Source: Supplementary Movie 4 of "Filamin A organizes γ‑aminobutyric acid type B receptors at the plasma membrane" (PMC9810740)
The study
The authors use single-molecule microscopy, binding assays and FRET to ask what controls where GABAB receptors sit and how they move on the plasma membrane, and whether filamin A (FLNA), a scaffold protein that cross-links actin, plays any part in this and in receptor signalling.

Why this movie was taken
It is an example of the fast two-colour single-molecule recordings. Living CHO cells express SNAP-tagged GABAB1 with GABAB2, and CLIP-tagged FLNA. Receptors are labelled with SNAP-647 (magenta) and FLNA with CLIP-TMR (green). Both channels are recorded simultaneously by TIRF microscopy, which lights only a thin layer at the cell surface. It is a single panel, strongly enlarged, so camera pixels appear as squares. Thin lines are tracked particle paths; a magenta one is seen in the last frame. One frame every 28 ms, 300 frames, clock from 0.03 to 8.52 s. Scale bar 500 nm; the field is about 4 µm wide. The caption does not say whether GABA was added.

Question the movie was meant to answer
How do individual receptor and FLNA molecules move over time, and how do their positions relate to each other?

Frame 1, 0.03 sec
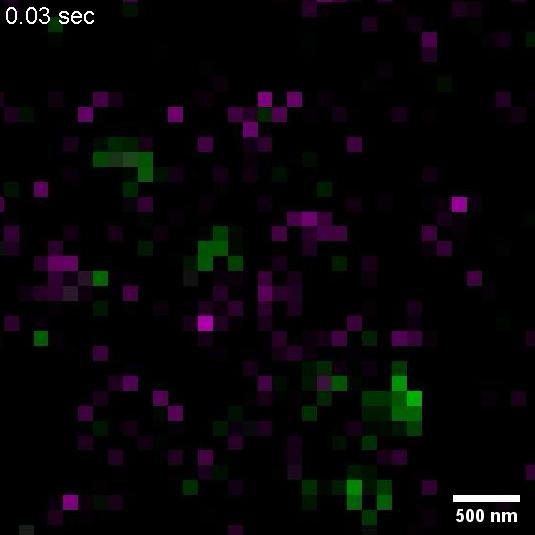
The system is the surface of a living CHO cell, where GABAB receptors sit in the plasma membrane just above the actin cortex. The receptor is an obligate pair: GABAB1 binds GABA, while GABAB2 activates Gi/o proteins. Filamin A (FLNA) lies on the cytoplasmic side as a long, flexible dimer that cross-links actin filaments and can bind the tails of membrane proteins. In general, a receptor can diffuse freely, be corralled by the actin meshwork or be held by a scaffold. Following both labels every 28 ms tests whether receptors slow, pause or travel with FLNA.

At the start, FLNA shows as a few separate patches near the membrane, strongest toward the lower right of the field, fitting a protein held at scattered cortical sites. SNAP-labelled receptors form dimmer patches, including one at the left edge and one near the centre; many isolated single pixels are probably camera noise. The two proteins are mostly apart. At the left-hand receptor patch FLNA signal touches the receptor's, but blurring over a few hundred nanometres means proximity does not show binding. One frame cannot reveal mobility, so which molecules are anchored and which diffuse remains open.

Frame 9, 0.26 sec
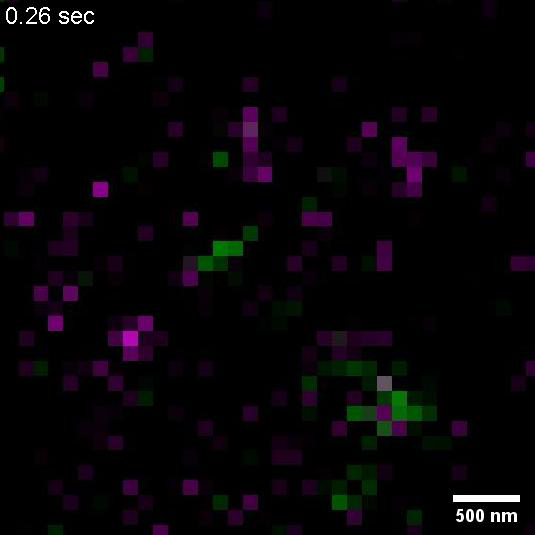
FLNA is behaving mainly as a held cortical protein, while receptors mix lingering with movement. The strong FLNA site at lower right and the one just left of centre stay within roughly 100-200 nm of their starting places for 0.23 s, as expected if FLNA is cross-linked into actin. A second FLNA spot about 750 nm below and beside the lower-right site flares at 0.09-0.12 s, drops out by 0.17 s and is weakly back in the same place by 0.23 s, so a held molecule with a blinking dye explains it better than repeated arrivals. The upper-left FLNA fades, by bleaching, blinking or leaving the thin lit layer.

Receptor signal appears on the lower-right FLNA site at 0.14 s and is still there at 0.26 s, so the two proteins stay within a few hundred nanometres of each other for over 100 ms. That fits a receptor briefly held or corralled there, but does not show binding, and true overlap also depends on how well the two detection channels line up. A second receptor lingers several hundred nanometres above this site, then dims, and the upper-right one also stays local without obvious FLNA, so unlabelled FLNA or other barriers may slow receptors too. The left-hand receptor remained in place until about 0.17 s; the bright one now below it may be a neighbour that diffused in.

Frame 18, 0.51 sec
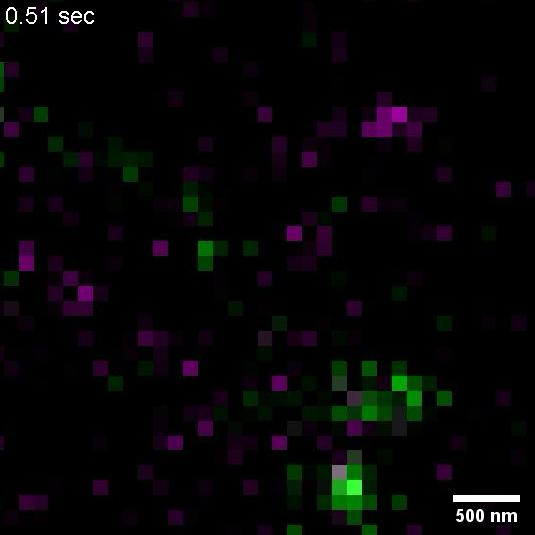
A receptor appears to be in loose, interrupted company with the lower-right FLNA site rather than locked to it. FLNA persists there throughout, now as two maxima roughly 400-450 nm apart, so the site holds more than one FLNA molecule. Receptor signal overlaps it clearly at 0.34 s, is largely gone from its core at 0.37 s, lies along its lower edge at 0.43 s and overlaps the nearer maximum again at 0.48 s, before weakening. One receptor roaming nearby, successive visitors or a blinking dye would all fit.

The FLNA spot below switches back on within one frame at 0.48 s, in the same place where it flared at 0.09-0.12 s. A dye leaving a dark state on an FLNA molecule that stayed bound to the cortex explains this most simply, although a new molecule could bind the same anchor. The FLNA left of centre weakens but keeps its place.

The upper-right receptor moves roughly 200-300 nm early on, then stays within about 100 nm from 0.34 s without visible FLNA. This switch from motion to confinement suggests cortical corralling or unlabelled partners. The left-hand receptors come and go too often to link confidently.

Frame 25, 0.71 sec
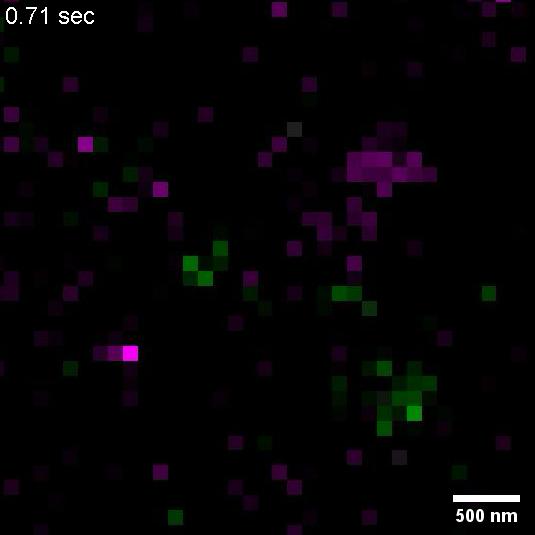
The upper-right receptor is released from its confinement by a quick hop. It stays within about 100 nm of its earlier place until 0.65 s, about 0.3 s in all, then shifts some 250 nm toward the centre of the field by 0.71 s with no FLNA visibly attached, so whatever slowed it was temporary. A brief hold in an actin corral or by unlabelled FLNA would fit, although a chance slow stretch of diffusion is possible.

The lower-right FLNA site stays put and no receptor remains on it. Instead a receptor is bright at 0.54 s between this site and the FLNA spot below it, and it keeps almost the same position until about 0.65 s, then is lost. It therefore lingers for about 0.1 s some 250-300 nm from the lower FLNA as drawn. That is close enough that a modest misalignment of the two channels would turn a near miss into an encounter, so brief capture beside this FLNA cannot be excluded.

That lower FLNA spot vanishes by 0.54 s, returns at the same place at 0.60 s and fades by 0.71 s, as expected from blinking of a molecule already held there. FLNA left of centre also flickers in place, consistent with cortical anchoring.

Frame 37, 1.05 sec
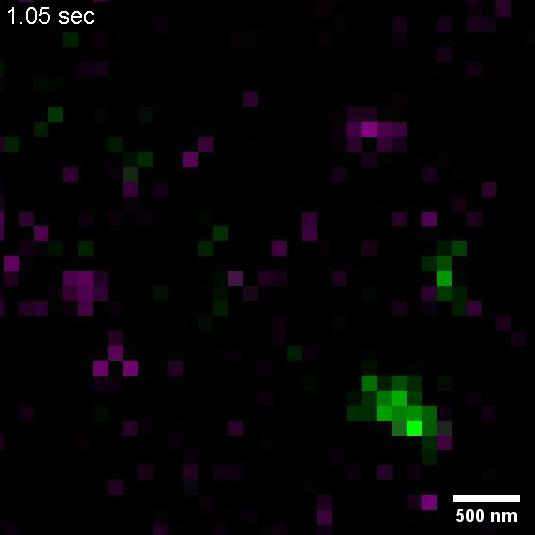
Receptors now linger in small membrane areas away from visible FLNA. The upper-right receptor, free to move in the last interval, slows again: it stays within about 150 nm from 0.71 to 1.00 s, then shifts a further 200 nm or so by 1.05 s. Alternating free and trapped motion would explain this, though one short path cannot exclude chance. A left-hand receptor likewise holds its area from 0.77 s onward. Actin corrals, other partners or unlabelled FLNA could slow them.

FLNA remains anchored. Its lower-right site weakens until 0.88 s, then brightens strongly in place by 1.05 s with no receptor centred on it. The cortex may have moved closer to the membrane, or additional FLNA dyes may have become visible. FLNA left of centre keeps flickering locally. Another FLNA becomes clear above the lower-right site at 0.88 s and stays within about 100 nm, probably bound to the cortex; recruitment or dye recovery could explain its appearance.

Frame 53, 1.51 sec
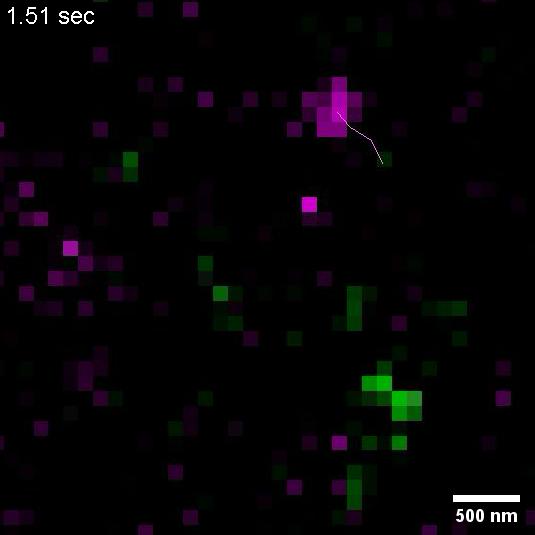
A GABAB receptor moves quickly through the membrane, then shortens its stride, without visible FLNA beside it. Its track, begun by 1.42 s, runs about 500 nm up and leftward in roughly 0.1 s. Two steps of about 200 nm are followed, from 1.48 s, by two of only about 70 nm, as expected either from the natural scatter of diffusive steps or from a receptor beginning to meet an obstacle. The nearly straight path need not mean transport, since a few random steps can line up. The upper-right receptor stayed local until 1.19 s and then faded, so whether it is the tracked one is unclear.

FLNA stays largely anchored. Its lower-right site persists and is drawn out along the same diagonal at 1.05, 1.42 and 1.51 s, probably because several molecules line one actin bundle. Receptor signal there is only noise-level.

The FLNA spot above this site is lost by 1.14 s, so its hold was shorter than I implied, unless its dye went dark. Another FLNA appears about 700 nm to its left and keeps its place until 1.51 s, through new binding, relocation or dye recovery.

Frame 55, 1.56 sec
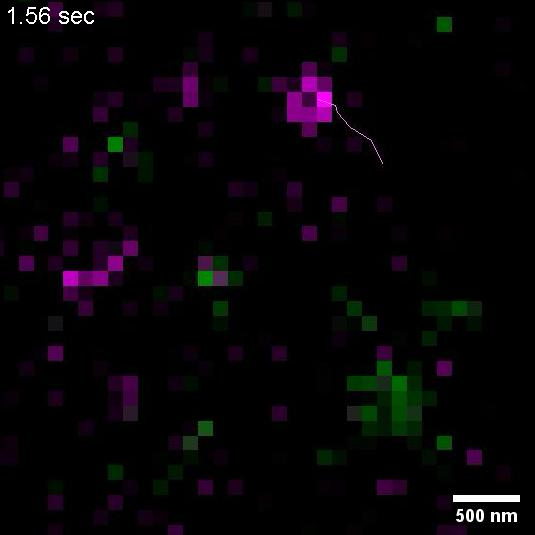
The tracked GABAB receptor is still mobile but no longer runs straight. After long steps of about 200 nm that had already fallen to about 70 nm by 1.51 s, it moves only about 50 nm by 1.54 s, close to what localisation error alone could produce, then about 130 nm leftward by 1.56 s. Uneven step lengths and a changed heading fit ordinary diffusion better than directed transport. A few short steps are too little to call a trap, and no clear FLNA signal lies within the receptor spot.

FLNA at the lower-right site stays anchored, dimming by 1.54 s and then spreading into a broader, rounder patch around the same centre. That weakens my actin-bundle reading of its diagonal shape: a few FLNA molecules in a mesh, sampled with few photons, would look similar.

FLNA left of centre also flickers in place. Receptor signal coincides with it in two pixels at 1.56 s, too little and too brief to show an encounter.

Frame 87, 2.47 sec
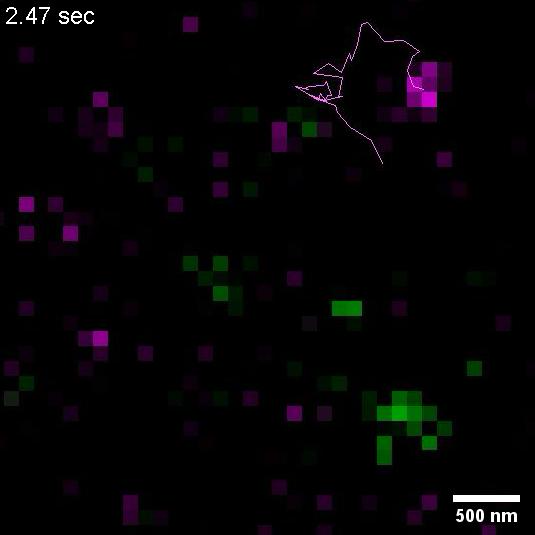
The tracked GABAB receptor switches between restricted and freer motion. From about 1.54 s until at least 2.02 s its path folds back on itself within roughly 350 by 180 nm, so the short step I hesitated over now looks like the start of a temporary confinement. By 2.16 s it has left the area, and it then travels about 1 µm of curving path in 0.3 s. The wandering within the area suggests a receptor corralled by cortical actin more than one bound rigidly, although chance returns during diffusion remain possible.

No persistent FLNA signal marks the confinement area. One or two FLNA pixels beside the receptor at 2.16 s are too brief to show contact, and unlabelled or dark FLNA could still be involved.

The lower-right FLNA site changes outline but holds its place, while FLNA roughly 800 nm to its upper left reappears within about 100 nm at 1.88, 2.16 and 2.47 s, fitting a cortically anchored molecule that flickers.

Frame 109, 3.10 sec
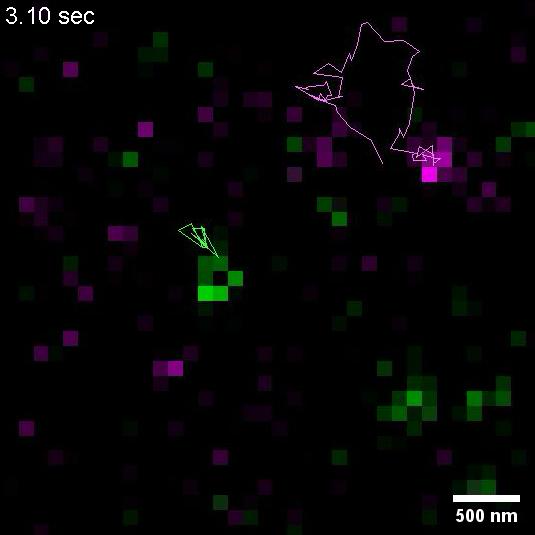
The tracked GABAB receptor goes through a second cycle of release and slowing. After a brief backtrack it moves about 500 nm downward until just before 2.78 s, then folds its path back on itself within roughly 230 by 150 nm until at least 3.10 s. A second slow stretch of about 0.3 s at a new place fits transient traps such as actin corrals, but a receptor diffusing freely at this speed also folds its path this tightly now and then, so two such stretches do not settle it. No visible FLNA persists beside it, though unlabelled FLNA could still contribute.

The FLNA left of centre is now tracked too. From about 2.67 s its path turns back repeatedly within roughly 220 by 250 nm, fitting cortical tethering, with part of the spread probably from localising a dim dye. Its track lies steadily about 200 nm above its visible signal, whereas the receptor's track lies on its own signal. The tracks are probably corrected for channel alignment and the FLNA image is not. If so, FLNA at the lower-right site was really some 250 nm from the receptor seen there at 0.14-0.26 s, while the receptor that lingered at 0.54-0.65 s lay within about 120 nm of the lower FLNA spot.

The lower-right site persists, and FLNA appears about 500 nm beside it at 2.98 and 3.10 s, through binding or dye recovery.

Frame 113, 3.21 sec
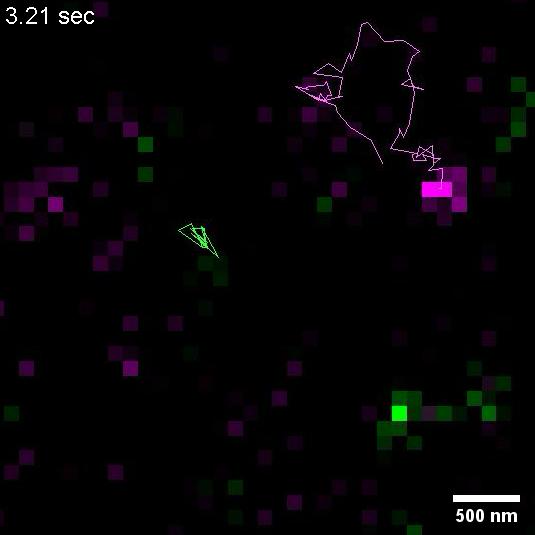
The tracked GABAB receptor leaves its second confinement area, but only by a short hop. Its path doubles back once between 3.10 and 3.15 s, in steps of about 100 nm, then moves about 150 nm downward by 3.18 s and hardly at all by 3.21 s. It now lies just beyond the area it had occupied, which would fit a receptor slipping over an actin fence into the next compartment. A slow drift of the trap itself, or simply wider local diffusion, is also possible. No FLNA signal accompanies the hop. The nearest weak FLNA, roughly 800 nm away, stays put and fades.

The tracked FLNA left of centre loses nearly all its signal over 0.1 s without visibly travelling, so bleaching, blinking or loss from the lit layer explains this better than lateral escape. The lower-right FLNA site persists, and its neighbour flickers in place.

At the left edge, receptor signal becomes distinct from 3.15 s, spread broadly, perhaps one mobile receptor or two close together.

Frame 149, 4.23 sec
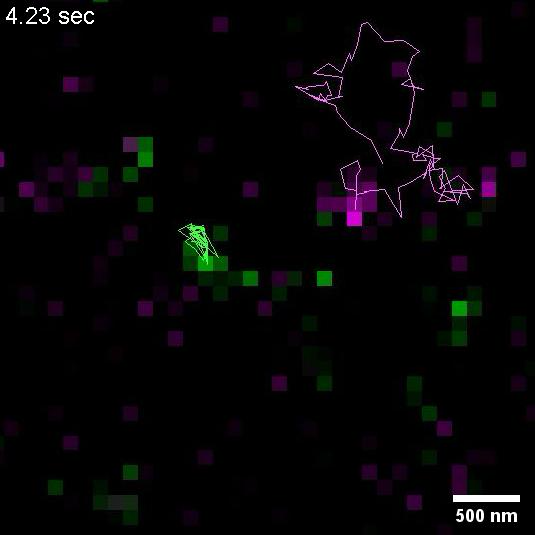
The tracked GABAB receptor stays longer in the confining region than its hop suggested, then escapes. It first wanders within roughly 330 by 320 nm around the new area, and by 3.72 s is back at the edge of the previous one. Two compartments joined by a leaky actin fence would fit, but so would one larger corral, roughly 450 nm across, holding it for about 1 s. Between 3.72 and 4.06 s it moves 500-600 nm leftward, then makes a small loop, too short to call another trap.

FLNA lies beside the receptor at 3.38 s but not at 3.55 s, so any contact was brief, and the receptor remained confined without it.

The tracked FLNA brightens again in the same place, supporting blinking of a tethered molecule. Its signal still centres about 200 nm below its track, so the channel offset remains and apparent overlaps need that allowance.

The lower-right FLNA site loses most of its signal between about 3.5 and 4.0 s and sits at roughly a quarter of its starting level by 4.23 s, through bleaching, darkening or unbinding of several labelled molecules. Another FLNA patch flashes far from the receptor, near the lower left, at about 4.1-4.2 s.

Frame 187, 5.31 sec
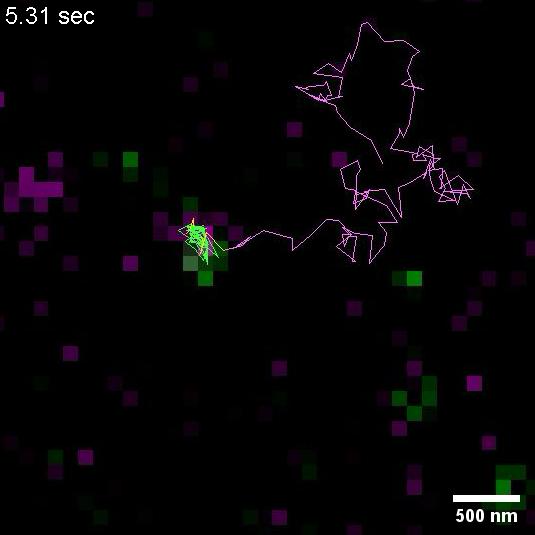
The tracked GABAB receptor has reached the tracked FLNA, giving the movie's clearest candidate encounter so far. It leaves its loop by 4.40 s, then folds its path within roughly 150 by 250 nm between about 4.6 and 4.8 s without persistent FLNA on it, another short slow phase. After 4.94 s it covers about 700 nm in 0.2 s in uneven, turning steps, hesitates just beside the FLNA around 5.14 s, and by 5.31 s its path lies within the area FLNA has occupied.

The receptor does the travelling while FLNA flickers in place, as expected if a freely diffusing receptor meets a scaffold tethered to cortical actin. The direct approach need not mean attraction, since diffusion can produce it. The newest track segment is drawn differently, probably to mark co-localisation. Overlap has lasted only about 0.1 s, so binding, shared corralling and chance passage all remain possible. Whether the receptor now slows and stays is the test.

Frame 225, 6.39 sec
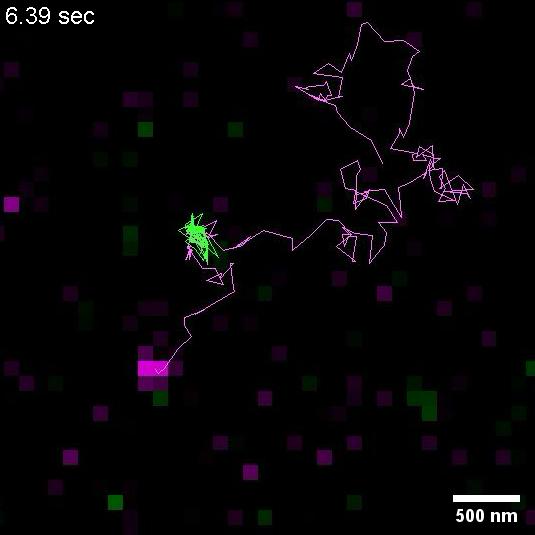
The GABAB receptor stays with the tethered FLNA, then leaves alone, so this looks like a temporary stop, not permanent capture. For about 0.6 s, from roughly 5.2 to 5.85 s, it remains within about 240 by 300 nm, with its path lying on the FLNA's own track. From about 5.65 s it barely moves, its path packed into about 60 by 105 nm for some 0.2 s, close to localisation error and the tightest stretch so far. The stay as a whole is no more compact than the receptor's earlier pauses away from FLNA, and free diffusion at its speed can give a pause like this somewhere in a track this long. Brief binding to FLNA or its partners therefore fits, but so do trapping in actin that FLNA cross-links and a chance slow stretch.

At 5.85 s the receptor slips off past the FLNA's lower edge. It makes a small loop a few hundred nanometres away by 6.02 s, then ends about 1 µm away by 6.39 s. The FLNA does not follow: it stays bright in place until 5.99 s, after the receptor has stepped off, then drops abruptly at 6.02 s to a faint flicker. Such a one-step loss fits bleaching or a dye going dark better than gradual unbinding. The distinct track segment reverts as soon as the two separate, supporting its reading as a co-localisation marker.

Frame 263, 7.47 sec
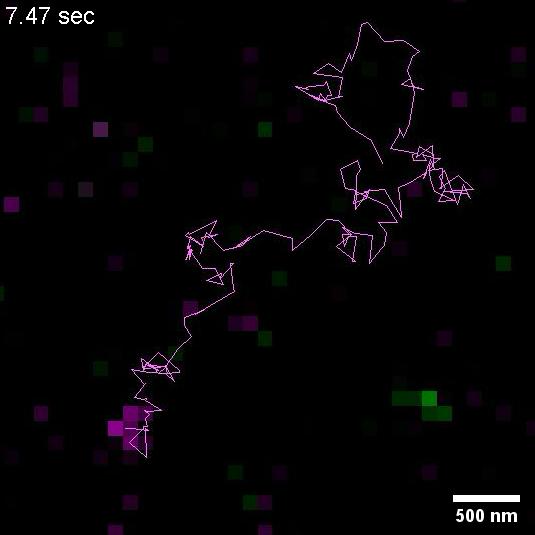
The GABAB receptor that left FLNA slows again without it, so lingering in this membrane does not need a visible FLNA partner. After covering about 1 µm, it folds its path within roughly 330 by 220 nm from 6.39 s until about 6.9 s. It then slips some 300 nm downward and lingers from 7.10 to 7.47 s, ending only about 0.5 µm from where it began. Successive leaky actin compartments would explain this, though unlabelled or dark FLNA could contribute, and so could chance slow stretches of ordinary diffusion.

Weak FLNA signal recurs at the lower edge of the tethered molecule's track until 7.30 s, suggesting that it stayed in place after the receptor left. Its track then ends, through bleaching, a long dark state or loss from the cortex.

The lower-right FLNA site keeps reappearing, including at 7.47 s, but only as one compact spot at the edge of the original patch and still at about a quarter of its early average. Most of its labelled FLNA has therefore been lost from view for over 3 s, by bleaching or unbinding, while a remaining molecule stays anchored and blinks.

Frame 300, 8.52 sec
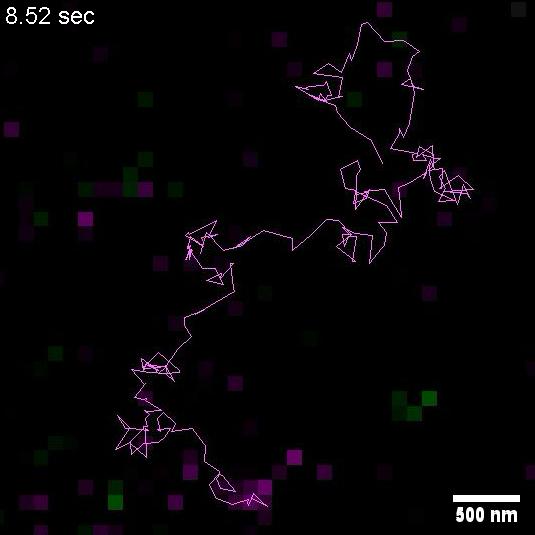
The GABAB receptor completes another cycle of slowing and escape, again without visible FLNA holding it. It wanders in the same small area until about 7.9 s, roughly 0.8 s in all, but over a wider 450 by 350 nm, so this is loose corralling or slow diffusion, not rigid binding. It then moves about 450 nm in roughly 0.2 s and curls round within about 430 by 250 nm until 8.52 s, too briefly to call another trap.

FLNA appears 600-700 nm from the slowed receptor at 7.64 s, is brightest at about 7.75-7.9 s and flickers on until about 8.46 s, in two spots roughly 350 nm apart. One of them coincides with the patch that flashed at 4.1-4.2 s, so FLNA probably sits at, or repeatedly returns to, the same cortical anchor. The receptor moves away without entering it. FLNA at 7.98 s touches the receptor in only one pixel.

The lower-right FLNA site remains visible to 8.52 s, supporting stable cortical anchoring, although only a dim remnant of the original patch is left. Overall, one mobile receptor slowed repeatedly, but only once with sustained FLNA overlap along its track; many tracks are needed to judge how much FLNA contributes.

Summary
GABAB receptors diffuse in the plasma membrane just above the actin cortex, where FLNA cross-links filaments. Mobile receptors therefore meet scaffolds that are probably anchored. FLNA mostly flickered in place: the lower-right site was visible from 0.03 to 8.52 s, though it fell to about a quarter of its starting signal after about 4 s, and the tracked FLNA stayed within about 350 nm from 2.67 to about 7.3 s.

The receptor tracked from 1.42 s moved at about 0.13-0.16 µm²/s on average and alternated between runs of several hundred nanometres and slower, folded stretches. It lingered at 1.54-2.02 s, around 2.78-3.72 s and briefly near 4.6-4.8 s without persistent visible FLNA. After 4.94 s it moved quickly to the tethered FLNA and stayed around it from about 5.2 to 5.85 s, then left alone while that FLNA stayed lit in place until 5.99 s. It slowed again at 6.39-6.9 s and 7.10-7.9 s, then moved on.

This fits diffusion interrupted by temporary traps, perhaps cortical actin compartments with FLNA as one contributor, but a single track cannot exclude ordinary diffusion. Short visits would let a receptor sample scaffolded sites while still exploring the membrane.

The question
The movie answers this partly. It shows clearly that the receptor is mobile with slower stretches (the track at 2.47, 5.31 and 8.52 s), whereas FLNA is nearly immobile (lower-right site at 0.03, 1.05, 2.47 and 8.52 s; compact track at 5.31 s). Their positions are usually separate. The clearest co-localisation, at about 5.2-5.85 s, was a pause of roughly 0.6 s, visible beginning at 5.31 s, with the receptor's later departure drawn in the 8.52 s track. The drawn FLNA signal lies about 200 nm from its own track, probably uncorrected channel alignment, so overlaps judged from the signal alone, such as those at the lower-right site at 0.14-0.48 s, are unreliable. Overlap at this scale cannot separate binding from shared corralling or chance, and a single tracked encounter cannot show how often FLNA slows receptors.

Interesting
1. The receptor slowed several times without visible FLNA. Actin fences, other partners or unlabelled FLNA could be responsible, and in another movie from the same study a receptor's path lies along an actin fibre. I am fairly confident of the slow stretches but not of trapping: in simulated free diffusion of similar mobility, between about 3 and 34% of tracks, depending on the diffusion rate assumed, spent as much time in such stretches. Compare many tracks with simulations, then image actin alongside, disrupt it with latrunculin, and test FLNA-deficient cells.

2. Late in the FLNA visit, the receptor's path tightened to about 60 by 105 nm for some 0.2 s, near localisation error and the tightest stretch of its track, before it left. It may have moved from loose corralling to brief binding, or this may be chance; confidence is low. Measure dwell times at FLNA for normal receptors and for mutants unable to bind FLNA, with and without GABA, using a non-binding membrane protein as control.

3. The lower-right FLNA site kept its place for 8.5 s, but early on it held at least two maxima roughly 400-450 nm apart, and after about 4 s only one dim spot at its edge remained. It may be a stable actin node whose FLNA molecules exchange, or simply several dyes bleaching on fixed molecules. I am confident that the site persists, but unsure about exchange. Photobleaching recovery or sparse two-dye FLNA labelling, with actin imaged, would test it.

